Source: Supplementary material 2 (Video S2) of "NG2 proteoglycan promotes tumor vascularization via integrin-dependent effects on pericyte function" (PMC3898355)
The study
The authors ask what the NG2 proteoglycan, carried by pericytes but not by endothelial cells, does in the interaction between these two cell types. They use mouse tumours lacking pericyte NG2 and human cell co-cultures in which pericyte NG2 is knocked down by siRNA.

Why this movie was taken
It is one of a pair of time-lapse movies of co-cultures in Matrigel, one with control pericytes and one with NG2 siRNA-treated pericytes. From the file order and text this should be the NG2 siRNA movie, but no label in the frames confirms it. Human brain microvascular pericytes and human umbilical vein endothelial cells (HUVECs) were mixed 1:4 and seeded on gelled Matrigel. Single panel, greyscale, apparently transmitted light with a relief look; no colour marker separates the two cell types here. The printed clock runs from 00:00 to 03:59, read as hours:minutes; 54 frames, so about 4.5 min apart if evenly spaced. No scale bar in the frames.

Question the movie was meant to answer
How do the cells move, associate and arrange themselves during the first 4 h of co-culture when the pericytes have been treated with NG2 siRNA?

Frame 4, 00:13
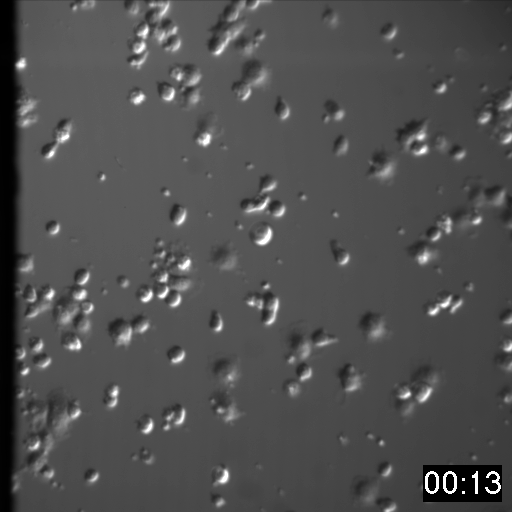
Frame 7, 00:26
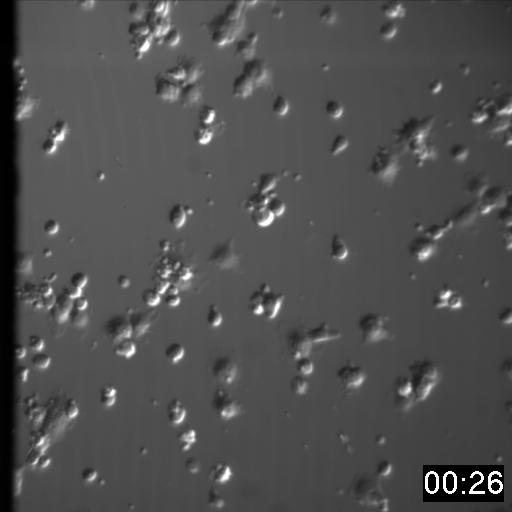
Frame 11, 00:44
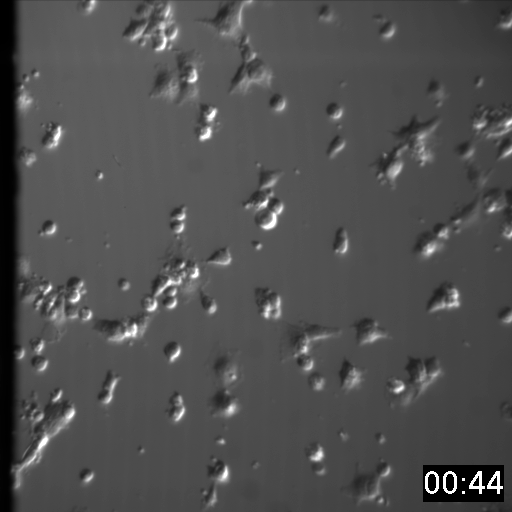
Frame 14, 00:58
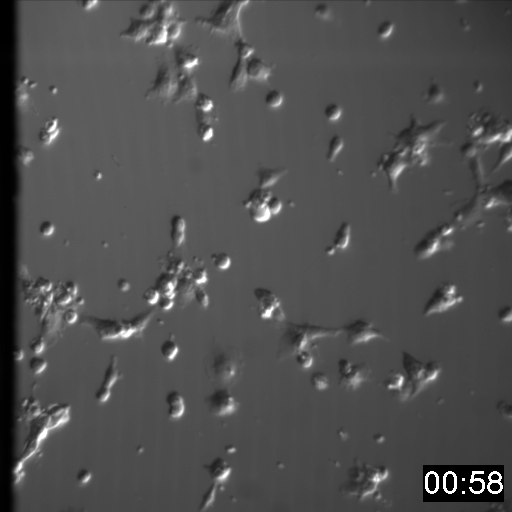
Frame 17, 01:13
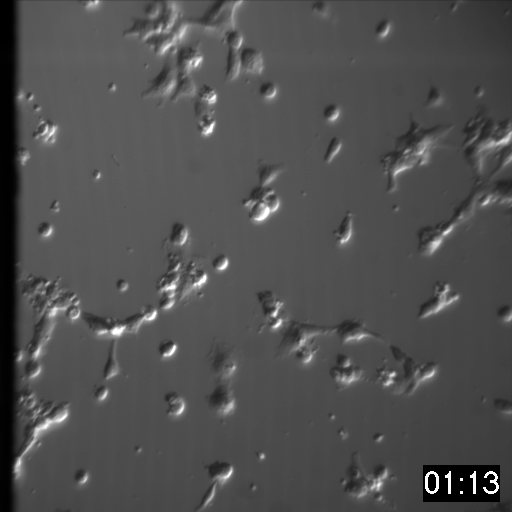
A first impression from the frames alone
Two touching cells take opposite fates: one elongates into the chain, the other is left behind and stays mostly round. Seen: a compact pair near 00:26 lengthens toward the crescent. By about 01:09 it has resolved into a spindle or wedge with a separate round cell behind it. The spindle is absorbed into the cord by about 02:07. The round partner makes only a brief point and remains single to 03:59, drifting left. The two began in nearly the same place on the gel, so local gel composition or distance to the chain does not easily explain the difference. Inference: they may differ in type (pericyte versus HUVEC), in siRNA uptake, or in viability or adhesion state.

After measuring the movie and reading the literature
Paired cells part: one joins, one stays
Of two cells stuck together on a gel, the one facing a nearby cell cord stretched out and was drawn into it while the other stayed round to the end of the film; one pair in the control film split in a similar way, but there the round cell joined later.

What cannot be tested comes first: the movie carries no label for cell type, siRNA or viability, so the cause of the split is open.

What is seen is clear for this one pair. A two-lobed pair sits below a crescent-shaped cord from frame 3 and stays compact until frame 9. Then only its upper member lengthens, toward the cord, to 60 px for the pair by frame 15. It touches the cord at frame 16, its tail leaves the round partner, and it is absorbed by frame 29. The partner stays round to 03:59, with brief small points. It moves 35 px left over frames 17-45, against 9 predicted from seven neighbours, so it either crawls weakly or is pulled by the left-edge cord.

I then scored clear, isolated touching pairs by eye in both movies. Among 8 (5 here, 3 control), 2 split fully for over an hour: this pair and one control pair. Only this one remained split at the end; the control partner was drawn to a cord by frame 46. In 2 more, both control, the cells differed in shape but both stayed on the cord. In 2 both joined, and in 2 neither did. Opposite fates are thus one outcome among several, and the control shows that NG2 knockdown is not required. Another control cell stayed round until about frame 27 and then joined, so roundness can be delay rather than fate.

The reader said that position could not easily explain the difference. It may: the upper cell was about one cell diameter nearer the cord and screened its partner. In 4 of 4 scored pairs where position differed and one went first, the nearer went first. That is few, unblinded, and partly built in by geometry. One control pair goes against it: both cells lay against spread cells but only one flattened. So position probably combines with uneven attachment. A mixed pair is possible, but at 1:4 only about a third of random pairs would be mixed, and siRNA matters only to pericytes.

Fig. 5b prints this field, yet the passages read discuss only network extent. The nearest opened paper, PMC12074657, already gives spreading and elongation before joining and easier linking by elongated cells. What remains is an unlabelled single-pair example of that behaviour, of low interest unless labelled pairs show a rule.

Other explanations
1. Pericyte versus HUVEC as the cause (about 15%). For: mixed culture. Against or neutral: at 1:4 random mixing only 32% of pairs are mixed, 64% HUVEC-HUVEC (arithmetic); no label, so untested.
2. siRNA uptake difference (about 2%). Only pericytes were transfected and NG2 staining fell 98%; a pericyte-pericyte pair has a 4% prior; a full split also occurs in the control (1 of 3).
3. Partner dead or poorly viable (about 10%). For: never spreads. Against: smooth outline, steady silhouette, no blebbing, small processes, about 26 px of motion beyond drift, though pulling by the left-edge cord could also cause that motion. No caspase-3 signal was found in siRNA-treated pericytes cultured alone, which does not test this cell.
4. Two daughters of one division (under 5%): bodies are separate in frames 1-2 and come together.
5. Tracking or stage drift artefact (under 3%): checks.

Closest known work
Nearest: PMC12074657 (opened, passages): time-lapses of endothelial networks on Matrigel; cites Parsa et al. 2011 for aggregation, spreading, then elongation and contact, and says elongated cells link more readily than rounded ones. Same: elongation before joining. Differs: network-level, endothelial cells alone. Left as new: only the description of one touching pair parting this way.
PMC4133044 (opened, passages): modelled and cited endothelial pairs that touch and retract on compliant gels. Differs: no split beside a cord in the passages read.
PMC6834294 (opened, passages): Matrigel patterning as contraction of a cell-gel composite; fits shared drift. Differs: no pairs.
PMC9600603 (opened, passages): HUVEC on Matrigel and with MSCs; nothing on pair fates in the passages read.
PMC2711623 (abstract only): round shape on soft gels. Parsa et al. 2011 was not found by search.

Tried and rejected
Opposite fates as the usual outcome of pairs: not supported (2 of 8). A permanently fixed round state: contradicted by two control round cells that joined late. Shared drift as the whole cause of the partner's leftward motion: rejected in x, not in y. Frame 43 shape change: a passing floating body. Specificity to NG2 siRNA: not supported. Not scored: main (300,380), where one round cell vanishes between frames 13 and 15, and control (265,430), where one cell disappears by frame 7; crowded clusters were also left out, so the 8 are a selected set. Whole-frame segmentation of the spindle merged objects, so a column profile and kymograph were used. Late automatic tracks of control cells c and e were replaced by viewing frames. Scale: the Fig. 5 bar gave implausibly large cells, so sizes stay in pixels.

